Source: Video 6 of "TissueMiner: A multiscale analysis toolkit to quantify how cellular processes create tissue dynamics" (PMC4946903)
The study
The authors segment and track the epithelial cells of the developing Drosophila pupal wing in long time-lapse movies, and build software to store, map and measure cell area, shape, packing, divisions and rearrangements, comparing vein and inter-vein regions.

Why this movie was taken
It is an example of mapping cell shape over the whole tissue. The wing is from a pupa with knock-in Ecad::GFP (grey; outlines the cells), unperturbed, kept at 25°C. In this kind of map, cell elongation is averaged in square grid elements (33 x 33 µm in the matching figure) and drawn as bars: bar length gives the magnitude and bar angle the axis of elongation. Single panel; the red clock runs from 0.0 to 16.9 h over 201 frames, about 5 min apart. No scale bar is visible. Bars are not evident in the first and last frames checked, so the overlay is taken from the caption and text.

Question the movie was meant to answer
How are the size and direction of cell elongation distributed across the wing, and do they change over time?

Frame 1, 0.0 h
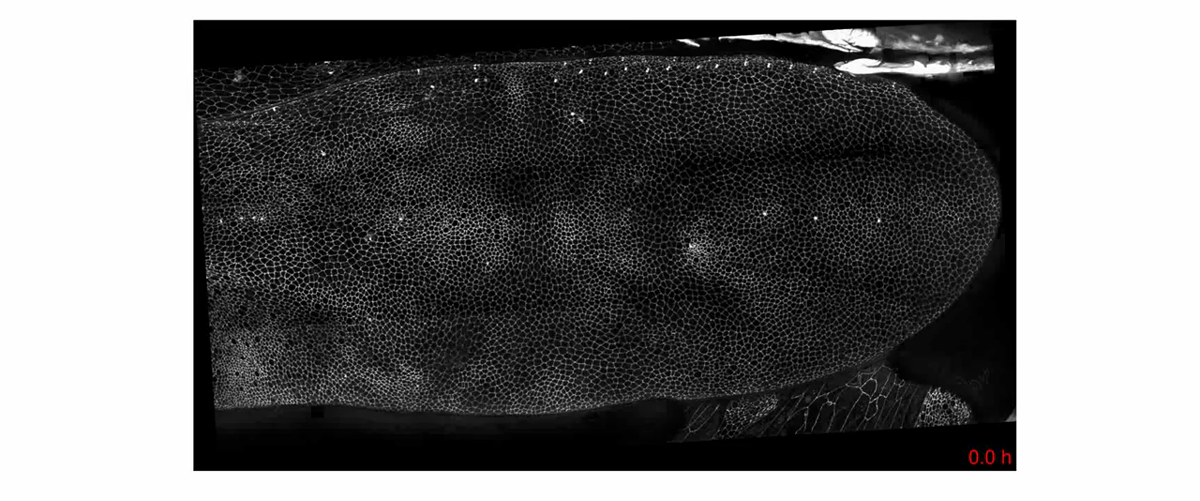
The pupal wing is an epithelial sheet whose cells are held together by apical adherens junctions. E-cadherin::GFP marks those junctions, so each cell's outline reports its shape. The rounded distal tip is in view, and roughly the proximal third of the field is prospective hinge rather than blade. In other work on this tissue, the hinge contracts while the extracellular protein Dumpy anchors the blade margin to the cuticle, putting the blade under proximal-distal tension (PMC4574473). Cells stretch, divide and exchange neighbours as the blade lengthens and narrows. Cell elongation is therefore one readable part of that response, and this movie asks where it is strong, which way it points and whether it lasts.

At the start, the blade is broad and its junctional network is continuous. Most cells are compact polygons with no strong shared long axis, so large-scale stretch looks weak or only local. Packing already varies: cells near the proximal posterior corner are much smaller than those in the central proximal tissue. Scattered large, round outlines are probably cells rounding for mitosis, though one frame cannot confirm division. Regularly spaced bright spots along the anterior margin, and a few in a row along the mid-blade, are probably developing sensory organs, the latter on vein L3. No elongation bars are visible, so I am judging shape from the outlines.

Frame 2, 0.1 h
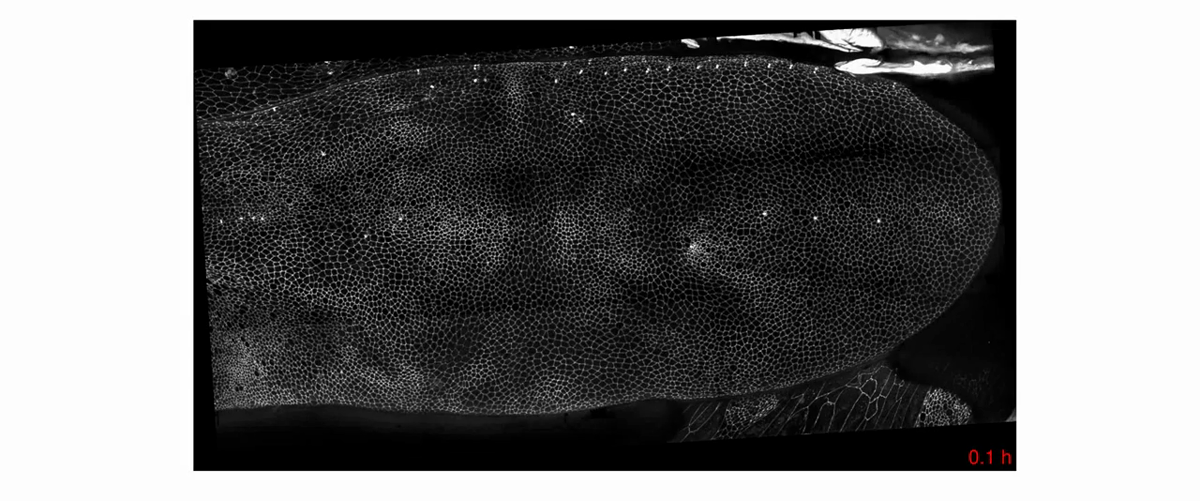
The blade shows no measurable deformation over these five minutes. Around the distal tip, the margin keeps its curve and the cells remain compact polygons without a common long axis. The three bright spots along the presumed L3 vein keep their spacing, so the tissue between them has neither stretched nor shortened detectably. Their number and position fit the three campaniform sensilla known on L3 (PMC7252329), which strengthens the earlier identification.

This stillness says that flow at this stage is slow compared with the frame interval, not that the tissue is free of stress. Junctions can carry tension from myosin and from neighbouring cells while their lengths barely change, and elongation should build up only over many frames. The dark, enlarged outlines scattered through the densely packed proximal posterior corner are still present, in slightly different places, so nothing here indicates a tear or sudden cell loss. Some may be cells rounding to divide, which two frames cannot confirm.

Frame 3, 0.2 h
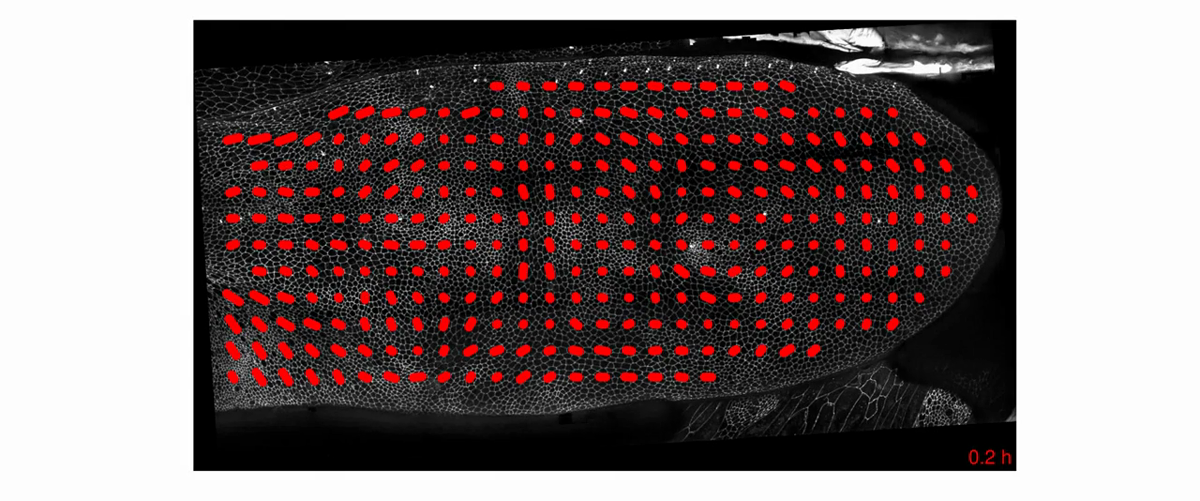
The wing's cells already carry a patterned elongation. The averaged bars, now drawn, show this; the outlines barely changed in five minutes, so the pattern was present before. Elongation is strongest proximally, in tissue that is mostly prospective hinge. Anterior cells there lengthen roughly parallel to the anterior margin, while small cells in the posterior corner lengthen obliquely, toward the posterior margin as they run distally. The two axes splay apart as they run distally. Through much of the blade the bars are short with mixed angles. Near the tip, and in a transverse strip at the prospective hinge-blade boundary, many tilt toward the anterior-posterior axis, so no blade-wide proximal-distal stretch exists yet.

My earlier reading of little shared long axis therefore holds for much of the blade but missed the ordered proximal regions.

The splay probably reflects stress in and around the hinge and the widening shape of the wing, but elongation left from earlier eversion or from growth could look the same. Shape alone does not measure tension.

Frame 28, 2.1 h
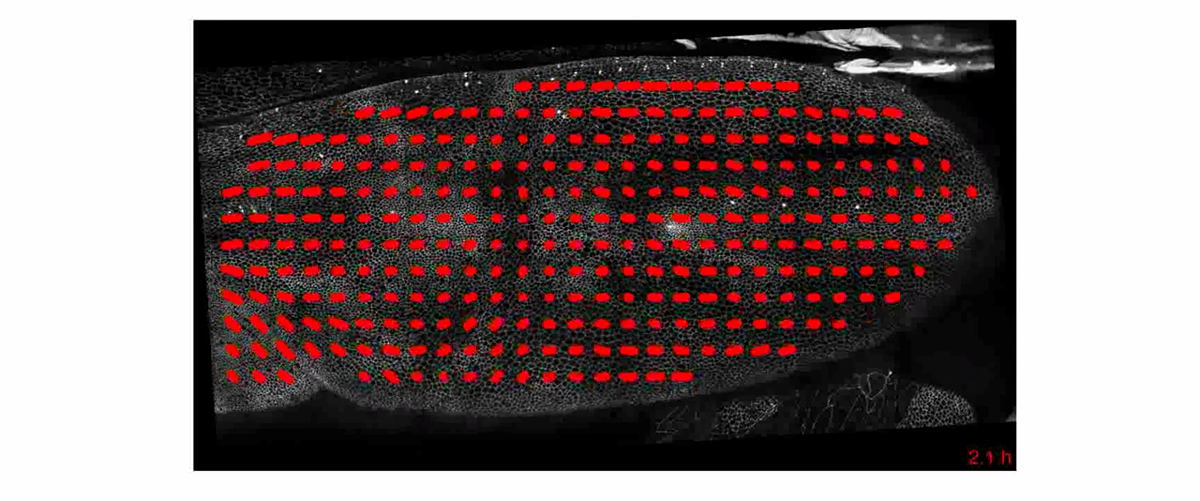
The blade's cells have begun to elongate along the proximal-distal axis, and this now extends well beyond the hinge. After little change in the first half hour, cells at the prospective hinge-blade boundary lose their anterior-posterior tilt, and most bars in the distal half turn toward the long axis, with many lengthening by 2.1 h. Cells nearest the tip lag, and some there still have short or tilted bars. The proximal posterior cells keep their oblique axis, while a notch opens in the margin beside them, perhaps marking local contraction or folding.

The distal tissue also flows: the L3 sensilla move proximally and slightly anteriorly. The outer two separate by roughly 16% while the inner two keep their spacing, the tip margin barely moves and the posterior distal margin draws inward. The prospective hinge is meanwhile shrinking: it shortens by several percent and its cells' apices become much smaller, through contraction, division or both. Tissue drawn toward a shrinking hinge against a held margin would flow this way, which fits Dumpy anchorage, although Dumpy is not visible here. Passive stretching may not be the whole cause. In published analysis of such wings, early neighbour exchanges widen the tissue along the anterior-posterior axis, and cells elongate more than the tissue does (PMC4574473), so exchange probably adds to the stretch at this stage.

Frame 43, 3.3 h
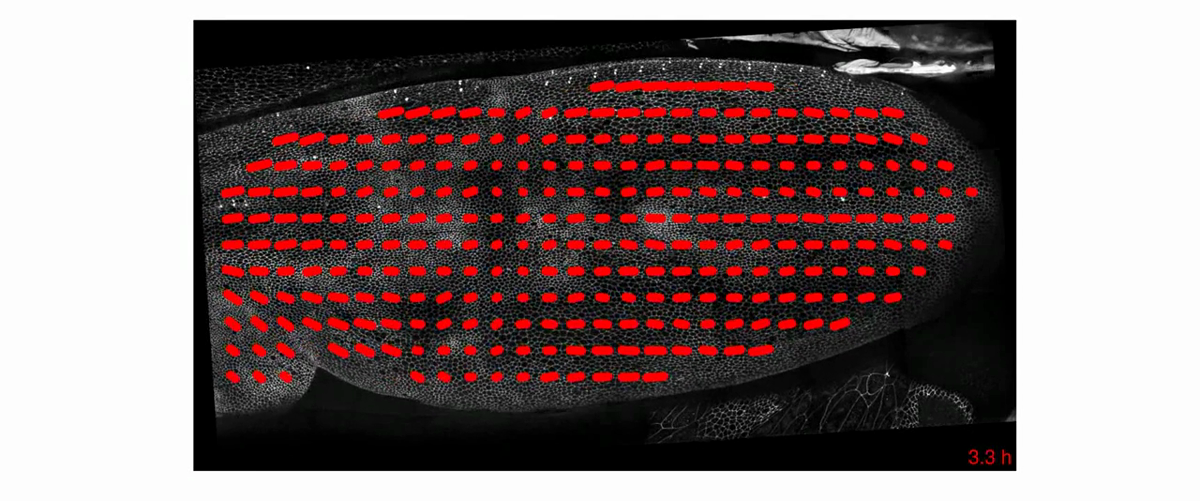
The blade's cells are now elongating along the proximal-distal axis across most of the distal half, as the blade narrows. Mid-blade bars lengthen and align gradually between 2.1 and 3.3 h. Some lagging cells near the tip also turn toward this axis, though others stay short or tilted, and a weakly elongated zone persists around the prospective hinge-blade boundary.

The posterior margin draws inward, the adjoining notch deepens, and the proximal anterior margin also shifts inward. The outer two L3 sensilla move proximally and separate by roughly another 6-8%, while the inner two still keep their spacing and the tip stays nearly fixed. The flow fits continued pulling from the shrinking hinge against a held margin, with net extension so far concentrated distally.

In the proximal posterior corner, oblique elongation weakens modestly, while cells just beyond the notch become more elongated. Local relaxation, or cells carrying their shape across fixed grid squares, could explain this. Exchanges are not resolved in these averages, but those reported at this stage are oriented anterior-posteriorly (PMC4574473), so they would add to cell elongation rather than relieve it.

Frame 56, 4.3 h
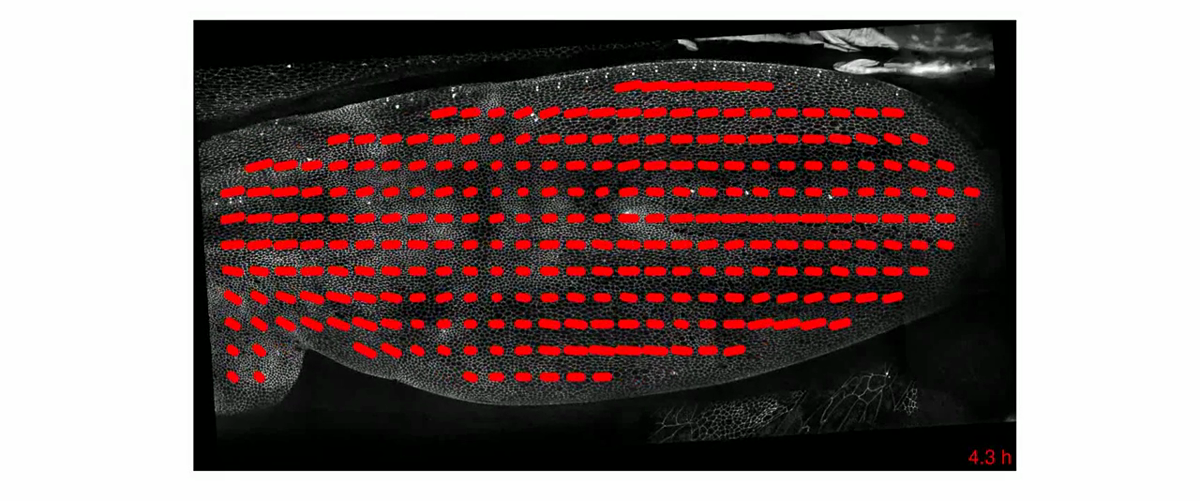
The blade's cells are still lengthening along the proximal-distal axis, and the lagging tip cells are now joining in. The bars lengthen gradually over the hour, most clearly in the distal mid-blade, and many of the short or tilted ones near the tip grow and align. A weakly elongated band persists around the prospective hinge-blade boundary, but its posterior part loses some oblique tilt.

The outer two L3 sensilla continue proximally, the inner one of them faster, so their gap widens by roughly another 5-6% while the tip margin barely moves. The inner two, whose spacing had held until now, begin to separate by a similar proportion, so net extension now reaches farther toward the hinge. The notch also shifts proximally, and the proximal anterior and posterior margins draw inward. Pull from the hinge against a held tip remains the best explanation for the flow.

The weak band shows that this response is uneven. Its cells may be losing an earlier transverse bias, or may differ mechanically from the blade; the averaged shapes cannot distinguish these.

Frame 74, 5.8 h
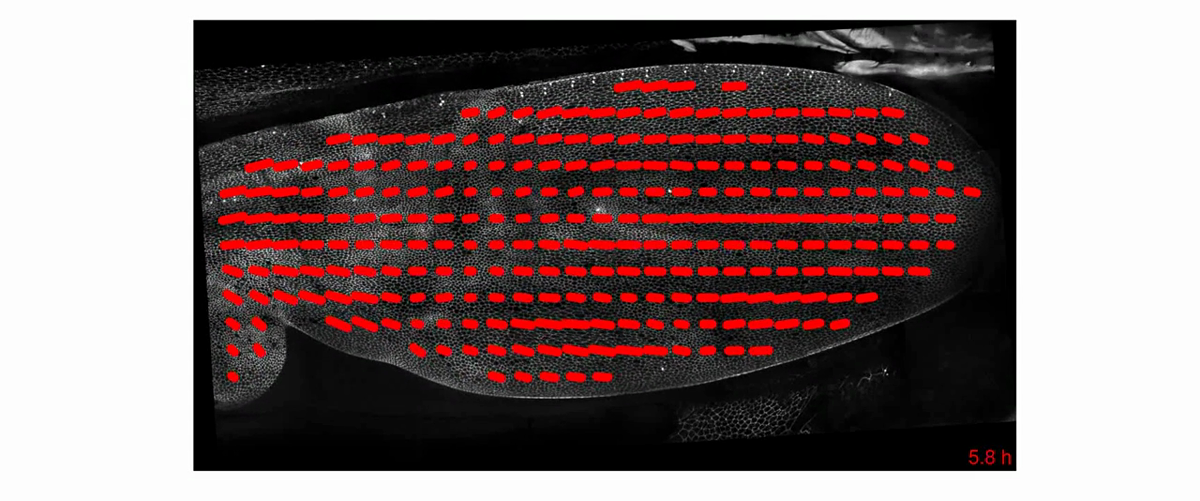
The blade's cells are still stretching along the proximal-distal axis, and the response is becoming more uniform as the blade narrows. Bars lengthen gradually in the distal half, forming a longer, well-aligned stretch through the mid-blade, and the tip cells have lost more of their tilt but are barely lengthening by the end. Cells in the posterior blade beyond the notch also turn toward the long axis. The weak band around the hinge-blade boundary persists, but its short bars now mostly lack transverse tilt, favouring slow loss of an old bias there.

Tissue keeps flowing hingeward: the innermost L3 sensillum and a bright junctional patch proximal to it both move proximally, the patch somewhat farther, while the tip stays nearly still. The notch retreats proximally, both proximal margins move inward, and the hinge shortens by roughly another tenth. This fits sustained pull against a held tip.

In other work, neighbour exchange relaxes this cell stretch only later, after first working against blade extension (PMC4574473). No overall relaxation is evident yet, which fits that early phase.

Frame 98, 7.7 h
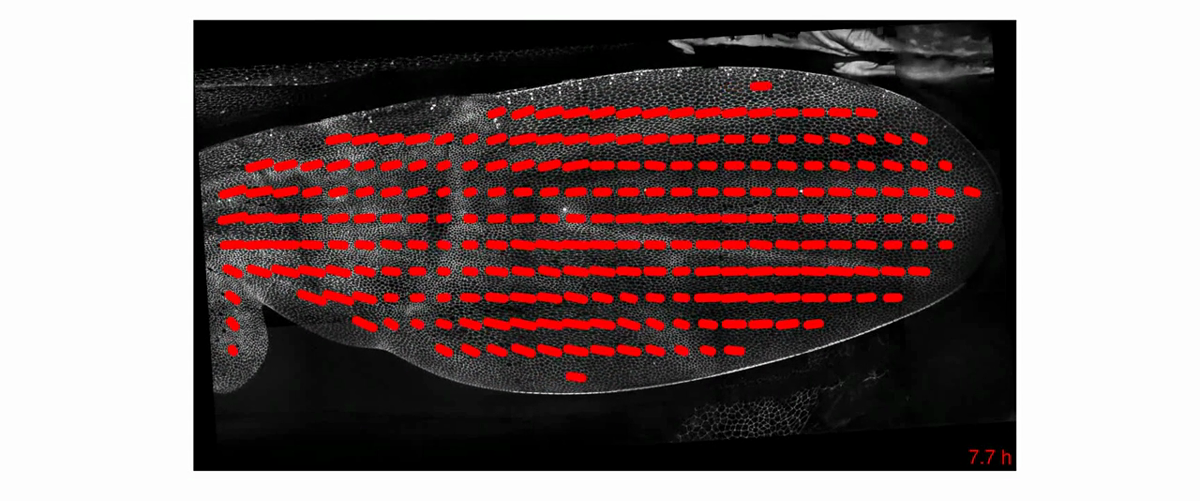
The blade's cells are approaching a peak in elongation, and the distal region is starting to behave differently from the proximal one. In the central distal blade and near the tip, the bars stop lengthening and some shorten modestly after about 6.5 h, while proximal mid-blade cells keep stretching along the long axis. Tissue still flows hingeward: the innermost L3 sensillum moves proximally, the bright patch proximal to it moves farther, and their gap widens by roughly 15% against a nearly fixed tip. Tissue that keeps extending while its cells stop lengthening probably shows neighbour exchange, perhaps helped by division, beginning to absorb the strain distally, though neither is resolved here.

The weakly elongated band narrows and shifts proximally with the flow, alongside a transverse band of bright junctions, so it is probably carried by its cells rather than fixed in place. Junctional bands sharpening in the posterior distal blade, with tilted cells nearby, are probably emerging veins, possibly including the posterior crossvein.

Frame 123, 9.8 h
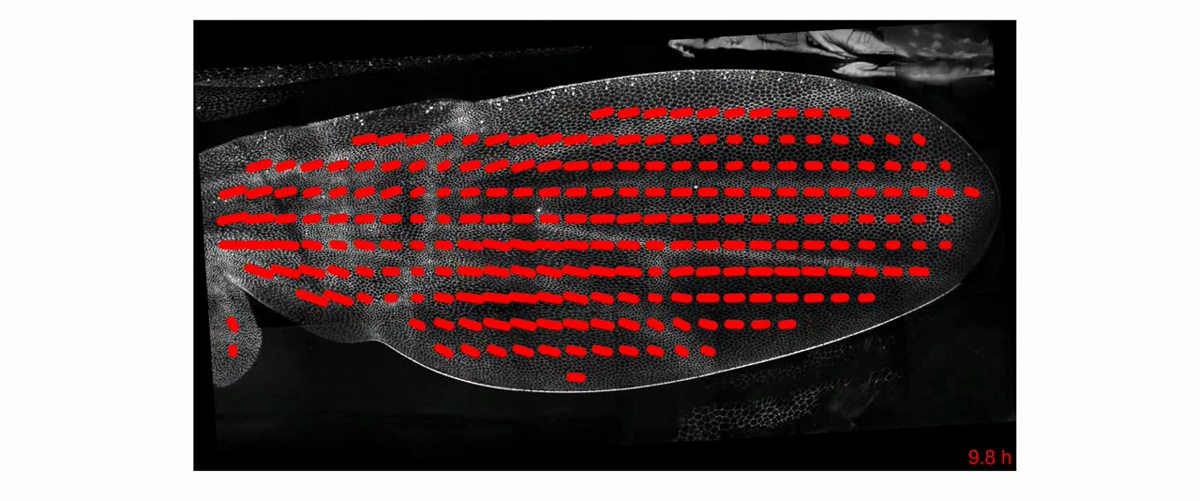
The distal cells are now relaxing their shape while the blade continues to extend, so elongation has passed its peak there. Between 7.7 and 9.8 h, bars shorten gradually across the central and anterior distal blade and near the tip, keeping their proximal-distal alignment. Posterior to the bright patch, cells in the proximal blade still lengthen, so the strongest elongation shifts toward the hinge. The patch still moves proximally faster than the middle L3 sensillum, and their separation grows by roughly another 10%, only a little slower than before, while both margins draw inward. Distal cells losing elongation during this continued extension supports the idea that neighbour exchange is taking up the strain. The reported turn of exchanges toward the long axis after about 22 hours of pupal life (PMC4574473) fits this, although easing tension could contribute.

The weakly elongated band again moves hingeward with the bright transverse band, supporting transport with its cells. Junctions sharpen along a narrow longitudinal path, probably L4, and a branch running posteriorly, probably the posterior crossvein; fainter tracks are also visible where L2 and L5 should lie. Obliquely elongated cells beside that branch suggest that vein patterning locally modifies the tissue-wide pattern.

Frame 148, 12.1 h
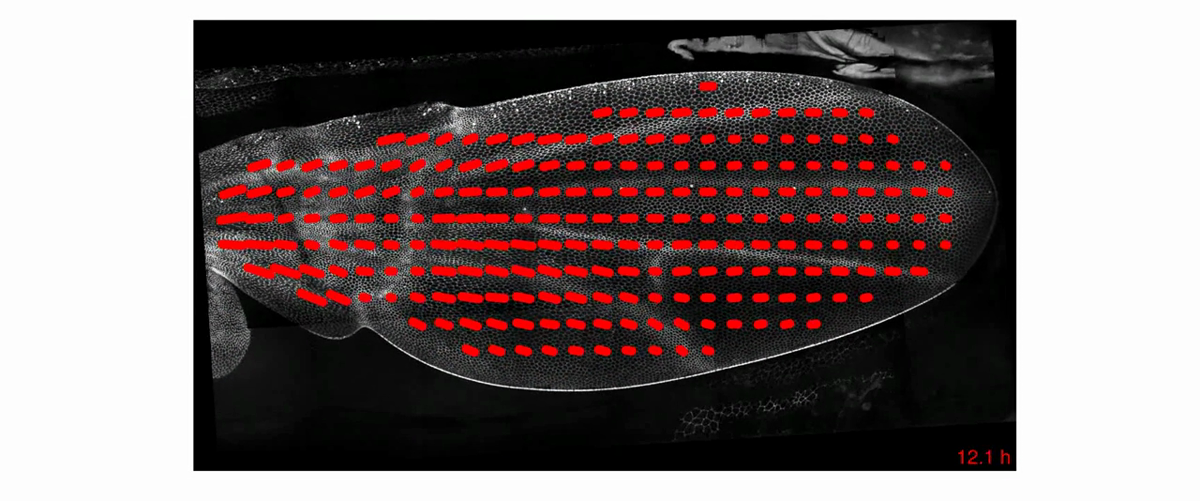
The blade's cells keep relaxing distally, and relaxation now reaches the posterior blade nearer the hinge. Bars shorten gradually across the distal blade and in the posterior proximal blade, mostly without losing alignment. Central proximal cells just distal to the transverse bright band stay strongly elongated along the long axis. Meanwhile that band and its weakly elongated cells move hingeward. A second posterior notch, at the hinge-blade boundary and distal to the early one, deepens as the anterior margin indents opposite it, so the boundary narrows into a waist.

The bright patch lies between L3 and L4, so it may be the anterior crossvein sensillum. It separates from the middle L3 sensillum by roughly another 7%, against a nearly fixed tip. The tissue between them still extends, so relaxation of cell shape is not simple recoil; neighbour exchange probably absorbs the strain, though it is unresolved here.

L4 has become a sharp line, the posterior crossvein continues to sharpen, and L2 and L5 strengthen as brighter tracks of closely packed junctions. Bars near L5 stay oblique, consistent with local vein patterning.

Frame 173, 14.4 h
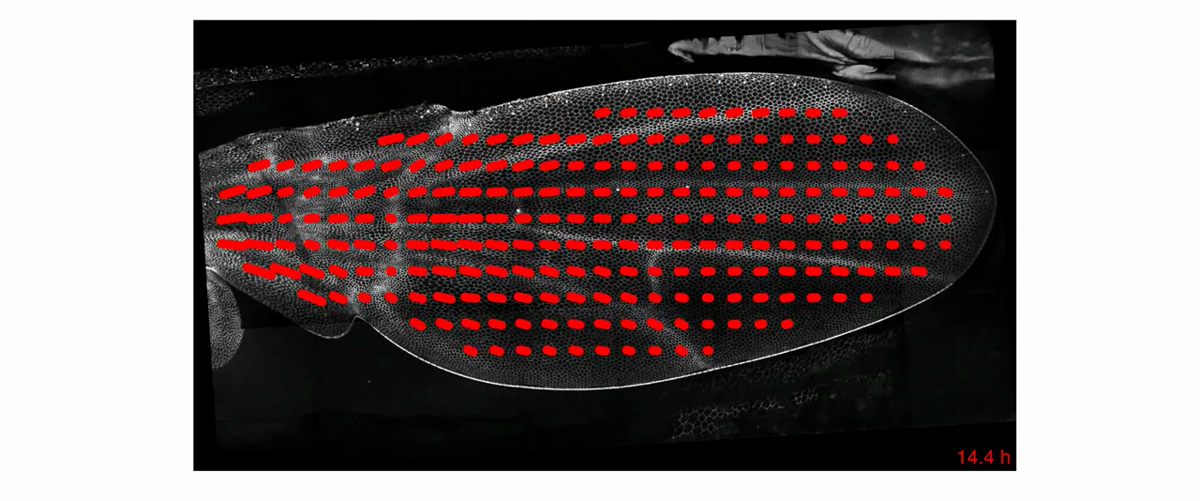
The blade's cells are still easing toward rounder shapes, but the tissue flow is now close to stalling. The patch near the probable anterior crossvein and the middle L3 sensillum both move slightly hingeward, and their gap widens by only about 1-2%, against roughly 7% in the previous interval. Bars still shorten modestly in the distal and posterior proximal blade and stay mostly aligned with the long axis. If tissue length barely changes while cells lose stretch, geometry requires other contributions, probably neighbour exchange along the long axis, to offset that loss; exchange is not resolved here.

The proximal end remains more active. The bright transverse band and its weakly elongated cells shift hingeward, more elongated cells take their place just distally, and the notch retreats slightly, so residual contraction probably persists there.

L2, L4, L5 and the posterior crossvein remain distinct, and L3 becomes clearer distally as a bright line of junctions. Oblique elongation beside L5 persists, so vein-related shape outlasts much of the blade-wide stretch.

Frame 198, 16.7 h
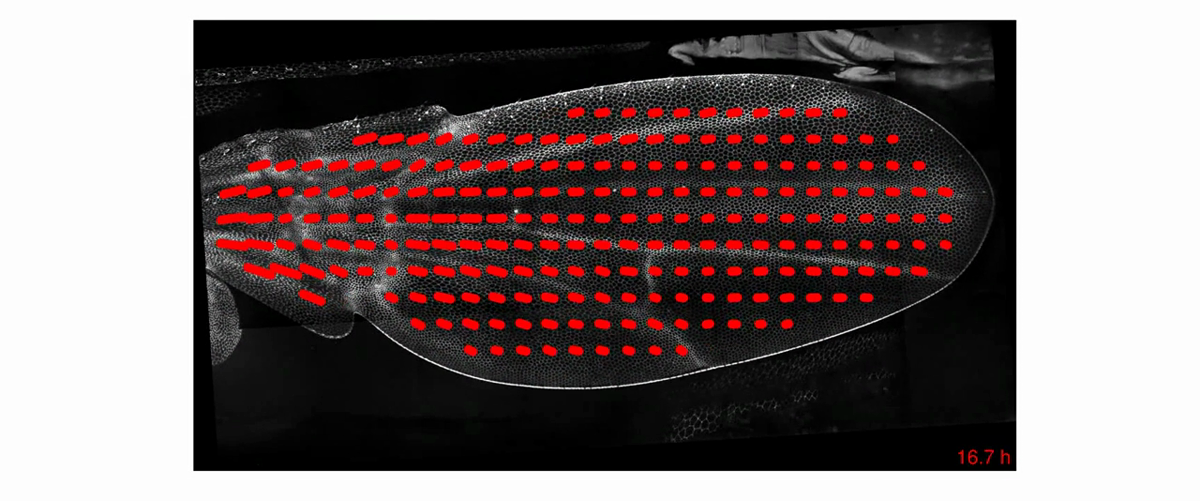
The blade has almost stopped extending, and its cells continue only a small, slow loss of elongation. The anterior crossvein patch and the L3 sensilla creep slightly hingeward together, with their spacing unchanged within measurement error against a nearly still tip. Bars shorten marginally in the distal and posterior blade, so any remaining neighbour exchange should be small; pull and resistance are probably near balance, though force is not measured here.

Relaxation is incomplete and uneven. Central cells just distal to the transverse bright band remain the most elongated in the blade, while cells within the band stay weakly elongated. That sharp contrast probably reflects the mechanics of the hinge-blade boundary or differences in cell packing. Oblique shape also persists beside L5.

Over the movie, then, elongation began weak and patchy in the blade, aligned proximal-distally, peaked first distally, and then declined there more than near the hinge. Alignment largely outlasted magnitude, as expected if cells rounded up without the blade losing its new length.

